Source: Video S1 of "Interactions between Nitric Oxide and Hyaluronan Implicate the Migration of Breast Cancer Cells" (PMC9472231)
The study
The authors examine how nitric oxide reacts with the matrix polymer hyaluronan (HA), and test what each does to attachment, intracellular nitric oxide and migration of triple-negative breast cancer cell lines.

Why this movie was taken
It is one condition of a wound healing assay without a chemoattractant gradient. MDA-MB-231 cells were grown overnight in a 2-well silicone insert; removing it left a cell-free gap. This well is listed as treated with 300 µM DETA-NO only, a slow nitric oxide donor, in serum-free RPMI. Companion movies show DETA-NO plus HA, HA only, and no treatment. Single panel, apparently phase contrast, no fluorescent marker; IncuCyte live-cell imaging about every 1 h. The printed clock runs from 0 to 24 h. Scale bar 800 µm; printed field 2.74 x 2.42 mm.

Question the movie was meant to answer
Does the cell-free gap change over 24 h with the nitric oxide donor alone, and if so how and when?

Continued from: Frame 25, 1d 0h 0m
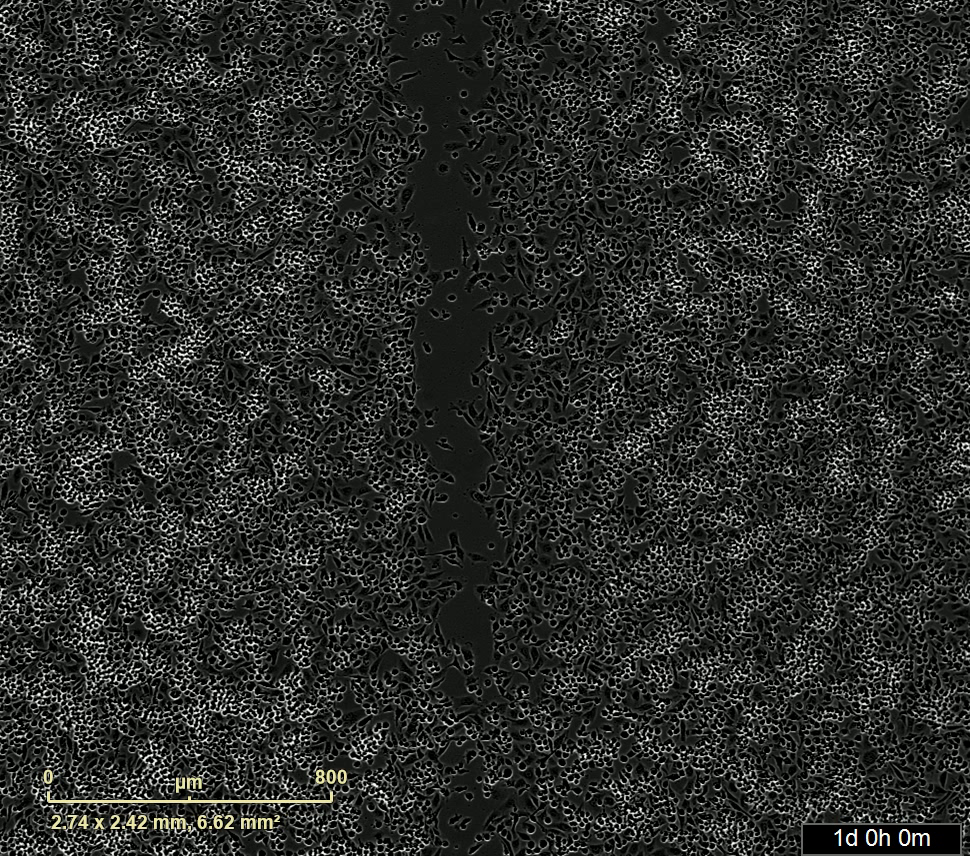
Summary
MDA-MB-231 cells line both sides of a bare strip, about 320 to 480 µm wide at 0 h. In other work these mesenchymal-like cells adhere weakly to one another and crawl singly, using actin protrusions and integrin adhesion, which fits the ragged fronts here. Edge cells barely moved in the first hour, then spread and became spindle-shaped by 4 h, when closure was already at its fastest. From 4 to 12 h they crawled in from both sides and absorbed attached cells already in the gap.

At the lower end, a clump that probably settled from suspension at 7 h, when the plate seems to have been disturbed, served as a stepping stone. Cells nearly linked the margins through it from 8 to 9 h, it split at 13 h, and a bridge held from 14 to 15 h. A one-cell-thick chain crossed at mid-height by 17 to 18 h but had broken by 21 h. Inside the sheets, compact clusters and sparse patches developed without visible mass detachment. Serum-free medium should limit division, so motility and spreading probably did most of the closing.

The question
Yes, the gap narrows but does not close. Above the lower-end bridge, the mean clear width falls from about 380 µm at 0 h to 310 µm at 4 h, 195 µm at 12 h, 160 µm at 18 h and 140 µm at 24 h, so a little over a third of the open area remains. The pace is about 17 µm per hour from 1 to 4 h, 14 until 12 h, 7 until 15 h, and about 3 after 18 h. The widest opening, just above mid-height, resists longest: nearly 290 µm at 12 h, about 265 µm at 18 h and 215 µm at 24 h.

The movie answers how and when the gap changes clearly. The companions bear on the role of nitric oxide. Relative to 1 h, this well keeps about 39% of its clear width at 24 h, against 82% in the well listed as untreated (where settled clumps cause part of the loss), 72% with donor plus HA and 59% with HA only. That agrees with faster migration under the donor, and other work found the highest transwell migration of these cells at 300 µM DETA-NO [PMC10580390]. One well per condition, matched by file order and starting from slightly different gaps, supports this without proving it.

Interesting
1. Closure slows after about 12 h. One sheet advanced about twice as far as the other up to 12 h, and above mid-height it then did nearly all of the advancing while the opposite margin and gap debris stayed put. Early spreading, relief of crowding, starvation or accumulated nitric oxide effects could slow closure; unequal density could explain the asymmetry. The pattern is fairly sure, the cause is not. Test: track edges against local density, with replicate untreated and spent-donor wells.

2. The initially even sheets become compact clusters and shifting sparse patches. The same happens in the companion wells, including the one listed as untreated, so it is probably not a donor effect. Weakly attached cells pulling past one another is likely, but some loss is possible. The pattern is sure, the mechanism moderately so. Test: nuclear tracking with a death dye, with and without a myosin inhibitor.

3. Links across the gap form and break, suggesting that contact does not hold migrants together. Confidence is moderate at hourly sampling. Test: image every 5 minutes with a membrane label, and compare cells re-expressing E-cadherin, which in other work aggregate more and migrate less as single cells [PMC2656544].

